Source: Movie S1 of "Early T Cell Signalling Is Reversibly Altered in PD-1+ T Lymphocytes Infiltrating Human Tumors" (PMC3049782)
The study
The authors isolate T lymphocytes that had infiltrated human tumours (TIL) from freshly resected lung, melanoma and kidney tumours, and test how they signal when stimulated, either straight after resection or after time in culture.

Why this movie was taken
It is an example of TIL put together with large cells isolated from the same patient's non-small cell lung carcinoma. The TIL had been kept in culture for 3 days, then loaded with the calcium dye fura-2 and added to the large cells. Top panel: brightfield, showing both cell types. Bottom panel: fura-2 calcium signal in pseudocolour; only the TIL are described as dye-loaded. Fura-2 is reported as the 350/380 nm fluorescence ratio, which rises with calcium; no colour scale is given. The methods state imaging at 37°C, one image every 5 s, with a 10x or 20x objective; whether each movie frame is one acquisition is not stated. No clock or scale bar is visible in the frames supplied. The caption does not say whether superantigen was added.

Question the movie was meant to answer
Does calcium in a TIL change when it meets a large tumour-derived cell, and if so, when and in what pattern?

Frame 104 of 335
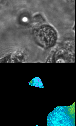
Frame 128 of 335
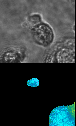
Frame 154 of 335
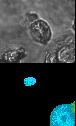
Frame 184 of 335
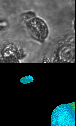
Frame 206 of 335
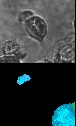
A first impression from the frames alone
Seven irregular calcium spikes begin only after the TIL has spread, and quiet spells end with recovered spike height. Seen: the ratio holds through approach and early spreading. It then spikes at about 115-121, 137, 149, 184, 240, 247 and 288, with no plateau and low returns between most spikes. The first three spikes shrink in turn. After about 45 quiet frames the second of a close pair (247) nearly regains the first height, and 288 is also tall. Established: store release plus Orai1 entry can give T cell oscillations, and adhesion can precede receptor signalling. Inference: the recovery looks more like a refractory system regaining capacity (stores, IP3 receptors or receptor clusters) than steady exhaustion. The question expected some response; the long silences followed by recovery are not explained by the background.

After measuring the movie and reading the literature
Tumour T cell pulses calcium after spreading
After flattening on a large tumour-derived cell, one tumour-infiltrating T cell fires seven irregular calcium bursts; whether longer rests give bigger bursts depends entirely on how one closely spaced pair is counted.

The claim here covers one cell: one fura-2-loaded lymphocyte from a lung tumour, touching one large cell from the same tumour, with seven calcium peaks. No antigen-free target, lone-cell movie or raw 350/380 data is available, so cause and mechanism are untested.

The bursts are real. I converted the false colour to a monotonic but uncalibrated scale and tracked the cell through all 335 frames. The two cells look apart to about frame 78 and close or touching from 82-92; the T cell is flattening by 98. Calcium first rises at 114. None of the seven spikes comes before touching or during spreading. Peaks fall at 120, 138, 149, 184, 240, 247 and 288, with heights 325, 188, 129, 162, 211, 322 and 292 over noise of 14. Frames do not repeat; a neighbouring bright mass and the brightfield do not follow the spikes; drifting cells do not trigger them. The dye mask shrinks as the ratio rises (r = -0.90 detrended; -0.54 raw), indirect support for a true calcium change. The first burst has a brief plateau, and late percentages depend on the colour measure.

The reader proposed that silence lets spike size recover. This turns on one pair. Peak by peak, interval and height are unrelated (rho 0.03), and a depletion-recovery model is no better than shuffled heights (p 0.20-0.39 on three measures), because a full-sized spike at 247 comes seven frames after another. But calcium had not fully returned at 244. If the pair is one event, the model fits well (p 0.006-0.019), with recovery over about 40-60 frames. If the earlier incompletely separated pair is merged too, the fit fails (p 0.17). The merge was chosen after seeing the trace. Published HEK293 spiking shows positive, absent and negative interval-amplitude correlations (PMC12373179). I therefore cannot tell.

The ordinary account is intermittent signalling in a T cell conjugate, known from PMC7084896, where 13 of 17 conjugated and 6 of 20 lone cells oscillate, and from naive T cells (PMC3784497). Contact dependence is likely but modestly supported in this cell (chance 0.03-0.06).

The source legend already says this TIL 'makes several Ca transients'. Its contact figures, 2A and S5, show only averages. What remains unreported in what I read is descriptive: onset after spreading, irregular spacing, and tall late spikes. Single-cell traces like those behind Fig. 2A could decide the recovery question.

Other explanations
A. What starts the spikes.
1. Spontaneous spiking, contact coincidental: about 15%. For: 6/20 lone D10 cells oscillate; early silence only weakly improbable. Against: 0/7 before contact.
2. Motion, focus, misregistration, or mechanical/flow trigger: about 5% together. Against: speed equal in and out of spikes (0.18 v 0.19 px/frame); floaters at chance.
B. What sets spike height (separate question).
1. Refractory or depletion recovery, the reader's idea: about 30%. For: treating 240+247 as one event, a depletion-recovery curve beats shuffled heights on path height (p 0.006), green-minus-blue (p 0.013) and integral (p 0.019), tau about 40-60 frames; incomplete return at 244 gives some reason to merge. Using only the first of the pair also fits (p 0.018). Against: all seven separately, p 0.39, 0.28 and 0.20 on the three measures; merging also the similarly incomplete 138/149 pair, p 0.17. Merge chosen after seeing the data, 5-6 points, several variants tried. The unmerged test did detect simulated strong depletion (power 0.9-1.0), but not necessarily weak.
2. Varying input from the contact, or chance variation: about 65%. For: full-size spike 7 frames after another. Against: the merged fits above.
3. Steady exhaustion or bleaching: under 5%; late spikes are tall, baseline stable, though dye area falls from about 90 to 75.

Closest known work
Nearest: PMC7084896 (opened): fura-2, murine D10 T cells on CH12 B cells, oscillations in 13/17 conjugated v 6/20 lone cells. Same: contact-associated repeated calcium rises. Differs: cell line, specific antigen, faster (0.036 Hz). Left as new: only the descriptive case of one human TIL with onset after spreading and irregular spacing.
PMC3784497 (opened): naive mouse CD4 T cells oscillate on presenting cells. Differs: not TIL; passages read do not test height against pause.
PMC12373179 (opened): HEK293 IP3 spiking; recovery theory gives positive interval-amplitude correlation, measurements also include absent and negative. Differs: not T cells.
PMC8410835 (opened): fura-2 CTL calcium events during tumour contacts, compared with perforin events. Differs: mouse OT1 cells, different question.
PMC9942117 (search result only): integration of intermittent calcium signals in T cells.

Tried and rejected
- Repeated frames, neighbour signal, brightfield brightness, speed, floaters: none explains the spikes.
- Simple recovery fit with no depletion state, unmerged: sum of squares 29,610, worse than a constant 28,295.
- Height against next interval: rho -0.26.
- My first conclusion, that recovery was unsupported, was too strong: I had only modelled the unmerged peaks. The merged model fits, so the verdict is now 'cannot tell'.
- Dye-area correlation weakens to -0.54 without detrending.
- Four searches for this behaviour in TIL or a T cell height-against-interval test found none; titles and abstracts only.

